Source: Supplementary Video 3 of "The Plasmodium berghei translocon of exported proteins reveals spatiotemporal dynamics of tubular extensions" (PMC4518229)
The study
The authors tag proteins of the rodent malaria parasite P. berghei with fluorescent markers and image live infected red blood cells, to study the parasitophorous vacuole (PV, the compartment the parasite lives in) and the tubules that extend from it into the red cell.

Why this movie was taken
It is a photobleaching (FRAP) test on one living trophozoite of the mCherryPV line. mCherry is fused to an N-terminal piece of the parasite protein IBIS1 that is not enough for export; the marker labels the parasite's periphery and the tubules. Brightness (greyscale) is mCherry signal, by confocal microscopy at 37 °C. Chosen areas of a tubule are bleached with 200 ms pulses of a 405 nm laser, more than once. After a title card there is a single view; the printed clock (h:min:s) reads about 2 min 43 s at the end. Scale bar 2 µm.

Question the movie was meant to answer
What happens to the mCherry signal in the tubule and in the rest of the cell after each bleaching pulse?

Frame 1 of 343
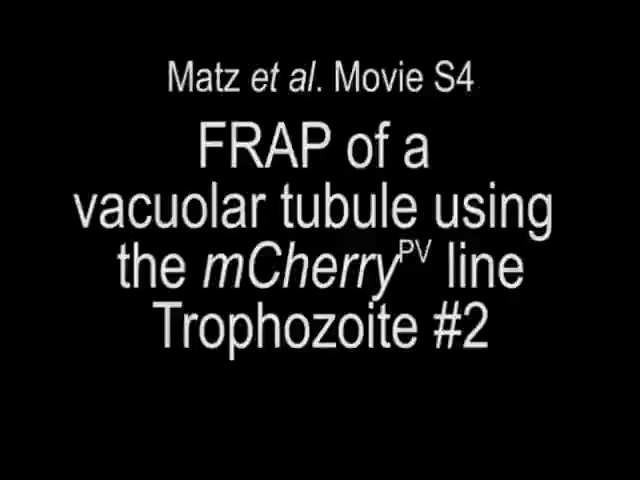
The system is a Plasmodium berghei trophozoite, the feeding and growing stage, living inside a red blood cell. The parasite sits within a parasitophorous vacuole, whose membrane separates it from host cytoplasm, and this vacuole sends membrane tubules out into the red cell. Proteins that the parasite secretes enter the vacuolar space first; in Plasmodium generally, those destined for the host cell must then be translocated across the vacuole membrane. Here mCherry carries a piece of IBIS1 too short for export, so it should be held back in the vacuole and report where that compartment reaches, at the parasite's periphery and along the tubules.

Bleaching asks whether those spaces are joined. The 405 nm pulse destroys mCherry fluorescence locally, so any quick return must come from unbleached molecules moving in, since new synthesis would probably be too slow over under three minutes. An open lumen predicts refilling of the tubule and, with repeated pulses, gradual loss from the rest of the vacuole; a sealed tubule would stay dark while the periphery kept its signal.

The parasite is not yet in view: this frame is only the title card, naming a vacuolar tubule of trophozoite #2, so its starting state cannot be judged.

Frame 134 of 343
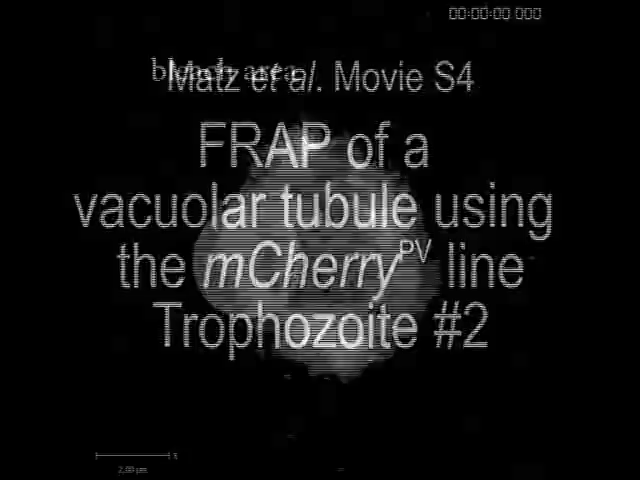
The living trophozoite is now coming into view at clock zero, apparently before any bleaching, so this is the starting state of its mCherry pool. The marker forms one broad, uneven domain about 6 by 7 µm, dimmer in the middle and stronger toward its lower end. That fits a vacuole wrapped around the parasite, with the parasite's interior holding less marker, although mCherry still passing through the secretory pathway could add to the signal inside. A mouse red cell is only about that wide, so the labelled domain probably fills much of its host, and some of the outer signal may come from vacuolar extensions rather than the parasite's own edge.

The round, smooth-edged bulge on the left is too regular for a vacuole and is probably the drawn bleach target rather than extra marker. The fading title hides the tubule inside it. Whether it connects to the vacuole cannot be judged yet, and the half-faded image is no brightness baseline.

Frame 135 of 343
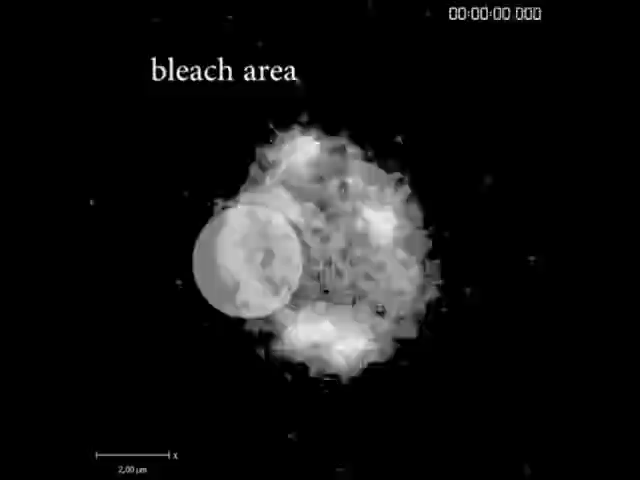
The trophozoite's mCherry pool is still at its starting state. The clock remains at zero and the overall brightening is only the title fading out, so nothing has been bleached or has recovered yet. The marker is concentrated in patches at the upper edge, the lower edge and toward the right, with weaker signal between them. This fits a vacuole that is wider in some places than others, or tubules folded against the parasite, around an interior holding less mCherry.

The sharp-edged disc on the left, about 3 µm across, is a drawn overlay marking the bleach target. Marker shows through it as a broad patch with a small dark gap, and this may be the tubule, perhaps curved. Its continuity with the vacuole is still unclear. The overlay is an even, half-transparent layer, so the mCherry pattern beneath can still be followed, although it looks brighter and flatter than it is.

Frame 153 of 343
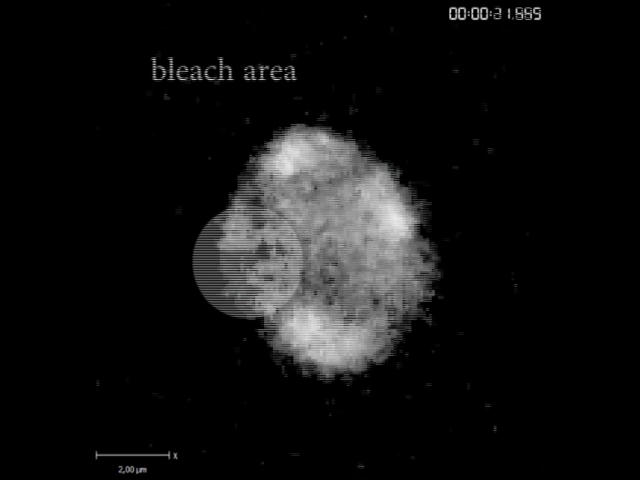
The trophozoite's vacuolar mCherry holds steady for about the first 11 s, with the upper, lower and right-hand concentrations staying in place while fine detail flickers. This gives a usable, if noisy, baseline: imaging alone causes no obvious loss. Steady brightness does not mean the protein is immobile, because molecules can exchange freely without changing the pattern.

Within the target, the marker repeatedly forms a curved band along the outer margin, around a dimmer centre, and runs down toward the lower concentration. This strengthens the case for a tubule looping out from the vacuole, though a bulging vacuole edge could look similar and contact does not prove a shared lumen.

The target and the cell edge just above it now look dimmer, perhaps from the first bleach. But this frame interlaces two time points, with a blended clock and a half-removed overlay, so neither bleaching nor refilling can be established yet.

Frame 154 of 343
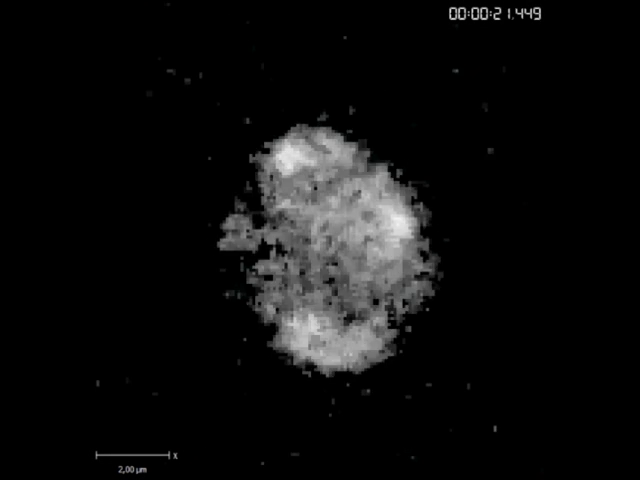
The first bleaching pulse has now destroyed much of the mCherry fluorescence in the target, confirming the dimming I suspected in the last note. The clock jumps from 11.7 to 21.4 s across the bleach. With the overlay gone, the curved outer band is broken: a faint patch remains on the outer side, its lower part is nearly dark, and only a thin, weak bridge reaches the parasite. The gap shows lost fluorescence, not a severed tubule, since membrane and bleached protein are probably still there. The target as a whole still shows about 60% of its starting brightness, and its outer half about a third.

The loss is deepest in the loop but not confined to it. The cell edge just above the target falls to about 40%. The upper, right and lower concentrations keep their places, yet each drops by roughly 10 to 14%, and displayed signal beyond the target falls by about 16% in all. Brightness was steady during imaging before the pulse, so the bleach itself probably caused this. Vacuolar marker may have passed through the bleached area during the roughly 10 s gap, but scattered or out-of-focus 405 nm light could do the same. Refilling is not yet shown.

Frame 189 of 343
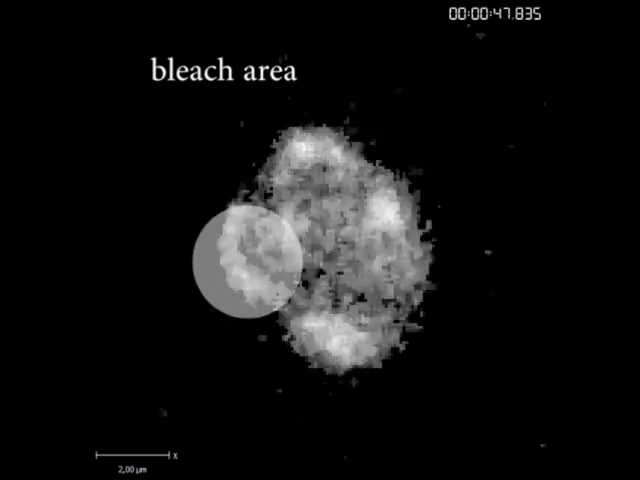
The bleached loop regains mCherry fluorescence, which points to exchange with the unbleached vacuolar pool and so to a shared lumen. Return is delayed: for about 12 s after the last note the outer part of the loop becomes fainter still, and a dark gap breaks it at about 34 s. Between about 33 and 43 s a curved band reappears around a dim centre and runs down to the lower vacuolar concentration. By 47.8 s the target holds roughly three quarters of its starting brightness, once the even brightening of the returned overlay is allowed for.

A small soluble protein should cross a wide, open tubule this short within seconds, so a slower return would suggest a narrow neck or crowded lumen. A lag followed by a quick rise is not the smooth curve expected of diffusion alone, so the loop probably also moved partly out of focus and back. The short-lived dark state of mCherry recovers in about 1 ms (PMC13034455), too fast to matter here, though longer-lived ones cannot be excluded.

The rest of the vacuole loses nothing further as the loop refills: displayed signal outside the target stays near its level just after the pulse. The loop is a small compartment, so this does not argue against supply from there. The overlay marks the same region for another pulse, not yet visible.

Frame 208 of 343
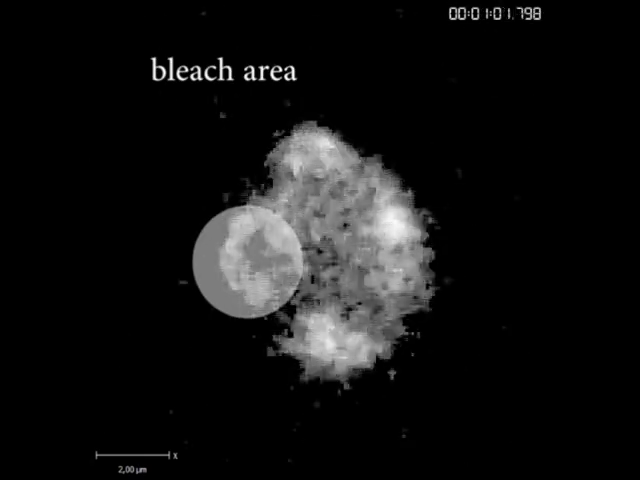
The refilled loop keeps most of its mCherry from about 48 to 62 s, with no new bleaching loss visible. Its marker repeatedly forms a curved outer band around a dimmer centre, much like the pattern under the same overlay before the first pulse. Such persistence makes a brief drift into focus a weaker explanation for the recovery and favours resupply from the unbleached vacuole. The loop does not brighten further. Its signal holds at about three quarters of the starting level until roughly 56 s and then dips to about 60%, while its outer margin draws in toward the parasite by about 0.4 µm and then moves part of the way back. That shift is larger than the flicker seen before bleaching, so the dip probably reflects movement of a flexible loop, or a change of focus, more than loss of marker.

At 52 and 62 s the band also curves back toward the parasite at its upper end, so the tubule may meet the vacuole at two places, though a rounded swelling seen in section could look similar. The upper, right-hand and lower concentrations are steady at the level left by the first pulse, so neither imaging nor the loop's presence drains them measurably here. The second pulse's effect remains to be seen.

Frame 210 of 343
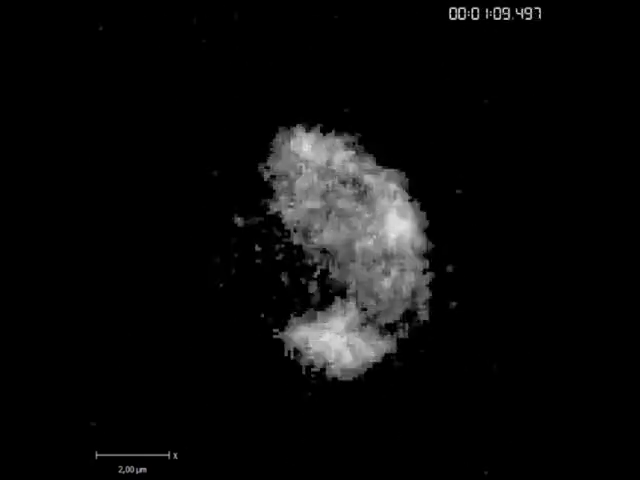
The second pulse has destroyed nearly all the mCherry fluorescence in the loop, so the marker that returned after the first pulse is itself bleachable. By 69.5 s the curved band is gone, leaving only scattered specks near noise level. The target holds under a tenth of its starting brightness, a far more complete loss than after the first pulse, which spared an outer patch. The loop's membrane probably remains, unlabelled and therefore invisible.

Loss reaches about 1 µm past the target into an already dim stretch of the parasite, opening a dark notch above the lower concentration. Unbleached marker there may have swapped with bleached molecules from the loop, but stray 405 nm light or a weak signal falling below display level could do the same.

The upper, right-hand and lower concentrations remain the brightest parts, but each dims by about a tenth, as does the displayed signal beyond the target as a whole. This is a second step down after a steady interval, repeating what the first pulse did. Loss from the rest of the cell therefore goes with each bleach rather than with ordinary imaging. Either vacuolar marker exchanges through the target during the roughly 8 s bleach gap, or the 405 nm light spreads well beyond it; the even drop in distant areas cannot separate the two. Refilling has not visibly begun.

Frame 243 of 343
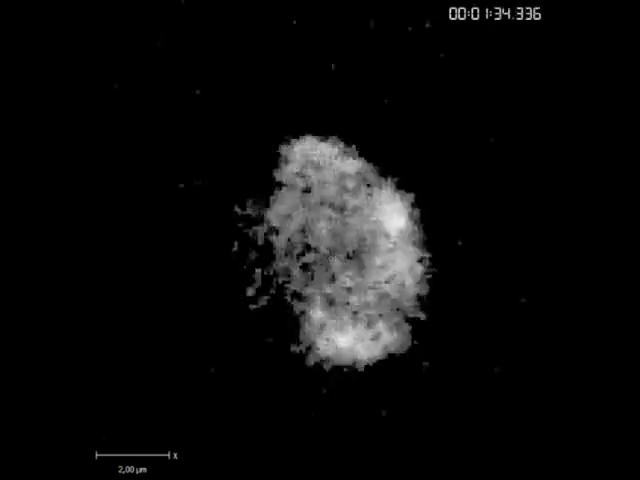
Unbleached mCherry is probably redistributing into the bleached region a second time, but the loop regains far less than before. The dark notch beside the lower concentration fills unevenly from about 40% of its starting brightness at 70 s to about three quarters by 94 s, when dim signal joins that concentration to the rest of the parasite. Most of the return within the target lies on its parasite side. Farther out, a weak, broken trace of the loop appears from about 82 s and is still fragmentary at 94 s, with the outer half near 5% of its starting level, whereas a continuous band had formed about 20 s after the first pulse.

Recovery nearest the remaining pool, with the loop lagging, is what exchange through a shared but restricted lumen would produce. A reversible dark state of mCherry should brighten all bleached areas together, though the loop's faintness makes timing hard to compare. The poorer return may reflect deeper bleaching or a donor pool left smaller by two pulses. Late in this interval the lower concentration also begins to edge toward the notch, so part of the filling could be movement.

The step down outside the target is not reversed: upper and lower regions stay near 70% of their starting brightness. With no further pulse they change little, so supplying the loop costs the rest of the vacuole little that can be seen.

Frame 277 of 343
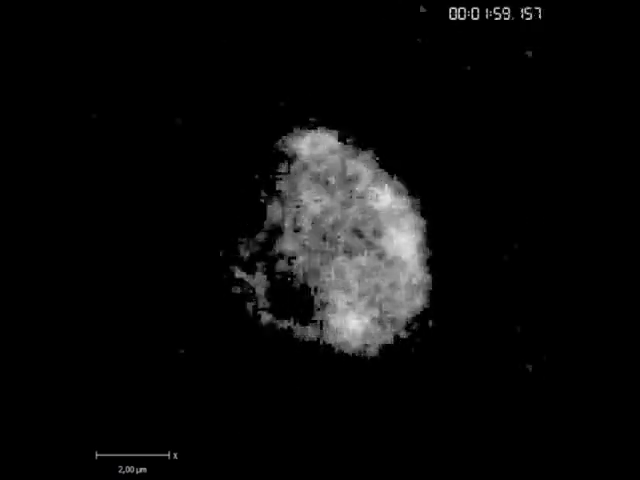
The loop stays faint after the second pulse, gaining little from 94 to 114 s. It appears only as weak fragments along its former course. At 119 s these join into a thin curved band running into the lower concentration, with the upper end still broken. One noisy frame cannot show that recovery has advanced, and signal in the target as a whole stays near a quarter of its starting level throughout.

The parasite's labelled outline now changes shape. Its lower edge draws up by about 0.4 µm, the lower concentration shifts away from the loop, and the right-hand concentration stretches into an elongated or double patch along the margin. The trophozoite or its vacuole is probably moving or turning slightly in the red cell. As the margin pulls away, the band at 119 s encloses a dark area about 1 µm across, between loop and parasite. This supports a looped tubule around host cytoplasm rather than a bulging vacuole. The notch inside the parasite's outline, dark after the second pulse, stays largely filled; the new dark space lies outside it.

The upper, right-hand and lower concentrations remain bright. Weak supply to the loop is therefore more likely to reflect a deep bleach or limited exchange than exhaustion of the vacuolar pool, although that pool is smaller than at the start.

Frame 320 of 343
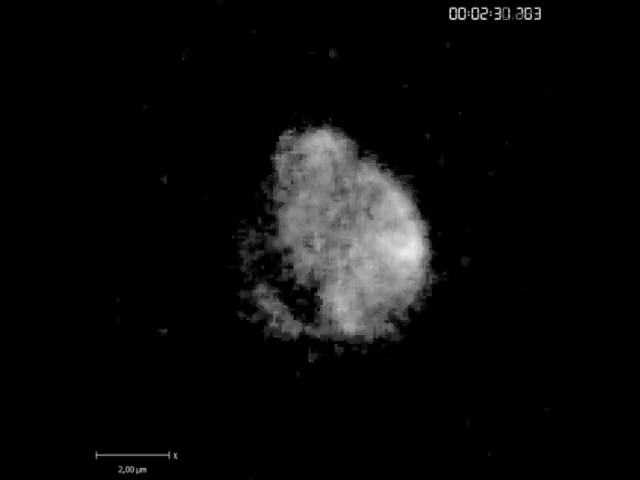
The loop keeps only a small mCherry signal from 119 to 150 s, so exchange with the vacuole has probably slowed to a partial plateau at about 25 to 30% of the target's starting brightness. Marker follows broadly the same course, but the band breaks up at 124 s, partly re-forms at 130 and 141 s, fragments again at 146 s, and rejoins the lower concentration at about 150 s. Such coming and going at a steady average is what a signal close to noise would give, so continuity in one frame is not a measure of recovery. The smoother look at 150 s partly reflects two blended time points.

Around 140 s the faint arc also reaches toward the parasite at its upper end, in keeping with a loop attached at both sides.

The parasite's lower edge keeps drawing up, by another 0.3 µm or so. The lower concentration moves with it and dims by about a fifth, and the upper one becomes more diffuse, while the right-hand side holds. Displayed signal beyond the target slips slowly by several per cent, unlike the sudden steps at the pulses. The continuing change of shape makes movement or refocusing a likely cause; slow bleaching by imaging or dilution into the loop could add to it. No third pulse is evident.

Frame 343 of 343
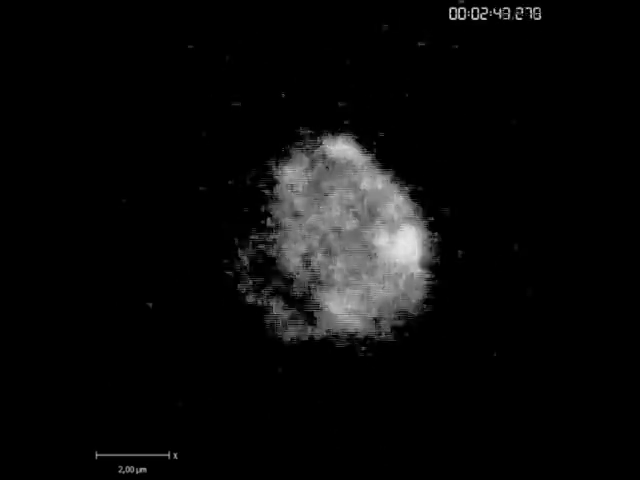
The loop holds only its partial mCherry refill up to the end, at about 168 s, almost 100 s after the second pulse. Weak, broken marker still follows the same course around a dark area beside the lower concentration, with no clear gain and no third loss; the target stays near 30% of its starting brightness. A plateau below the starting level would mean that exchange has nearly balanced at a lower concentration, or that some marker in the loop cannot exchange, but the faint signal cannot separate these.

The right-hand concentration tightens from a crescent about 2 µm long into a rounded spot about 1.3 µm across from roughly 153 s, as bright as before. The lower concentration no longer fades. A slight turn of the parasite or a focus shift could explain the rounding. The spot may be a vacuole pocket, or marker taken up into the parasite, which would not resupply the tubule.

Overall, each pulse removes signal from the loop and some returns, less the second time, which supports a connected but restricted lumen. Each pulse also takes a step of roughly 10 to 16% from the signal beyond the target, and that loss is not made good. The rest of the cell is therefore depleted, but whether through the tubule or by stray 405 nm light is not settled.

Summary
The trophozoite lives in a vacuole inside a red cell, and mCherry carrying too little of IBIS1 for export reports that space. Before bleaching (0 to about 12 s), the marker is steady but uneven, with upper, lower and right-hand concentrations and a curved band at the parasite's side, probably a looped tubule. By 21.4 s the first pulse has broken the band and also taken about 16% of the displayed signal beyond the target. After a lag of about 12 s, a curved band is back by 38–43 s, bringing the target to about three quarters of its starting brightness, probably because unbleached protein moves in from the vacuole. The second pulse erases the band by 69.5 s and takes another tenth from the rest of the cell. Weak, broken signal returns from about 82 s and stays low, with the target at about 25–30% up to the end at about 168 s. From about 90 s the parasite's lower edge draws up by about 1 µm, so late changes in the concentrations are partly movement. The simplest model is a tubule whose lumen joins the vacuole but restricts exchange.

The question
The movie answers much of it. In the tubule, each pulse removes mCherry fluorescence (frames 154 and 210). Signal then returns as a fairly complete band after the first pulse (189–208), but only as fragments after the second (243–343). In the rest of the cell, signal drops in a step with each pulse, by about 16% and then 10% of what was there, and does not come back. It is steady before the first pulse and between the pulses, so ordinary imaging does not explain the steps. In the companion movie of trophozoite #1, one pulse on a clearer looped tubule likewise dims the parasite body by about a fifth, and the tubule slowly regains signal. Depletion of the whole vacuole is therefore supported, but its route is not: protein exchanging through the bleached tubule and scattered or out-of-focus 405 nm light would look alike. The 8–10 s gaps around each bleach hide the decisive moments, display scaling makes the percentages approximate, and no unbleached neighbouring cell is in view.

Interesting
1. Refilling takes roughly 20 s over a few micrometres, with a lag, whereas a freely diffusing protein in an open tube should take seconds or less. A narrow neck, crowding or membrane binding could slow it, and movement of the loop through focus could distort the timing. Low to moderate confidence; faster imaging with bleaches at different distances from the neck, compared with a diffusion model, would test this.

2. Distant parts of the vacuole dim within a bleach gap of 8–10 s, while the loop needs longer to refill. If the dimming came from exchange through the tubule, that exchange would have to be fast, so stray light probably contributes. Moderate confidence; an equal pulse placed beside the cell, off any tubule, would show how much light alone removes.

3. The band encloses a dark area about 1 µm across (frames 208 and 277) and sometimes meets the parasite at both ends. It may be a tubule looping around red cell cytoplasm, supplied from two sides. Moderate confidence, since trophozoite #1 has a similar loop; three-dimensional super-resolution or electron tomography, or bleaching one limb, could distinguish it from a swelling.

4. The right-hand concentration stays bright and becomes rounder near the end (frame 343). It could be a poorly exchanging vacuole pocket or marker inside the parasite. Low confidence, since the parasite moved and focus may have changed; bleaching it directly, with vacuole-membrane and food-vacuole markers, would tell.

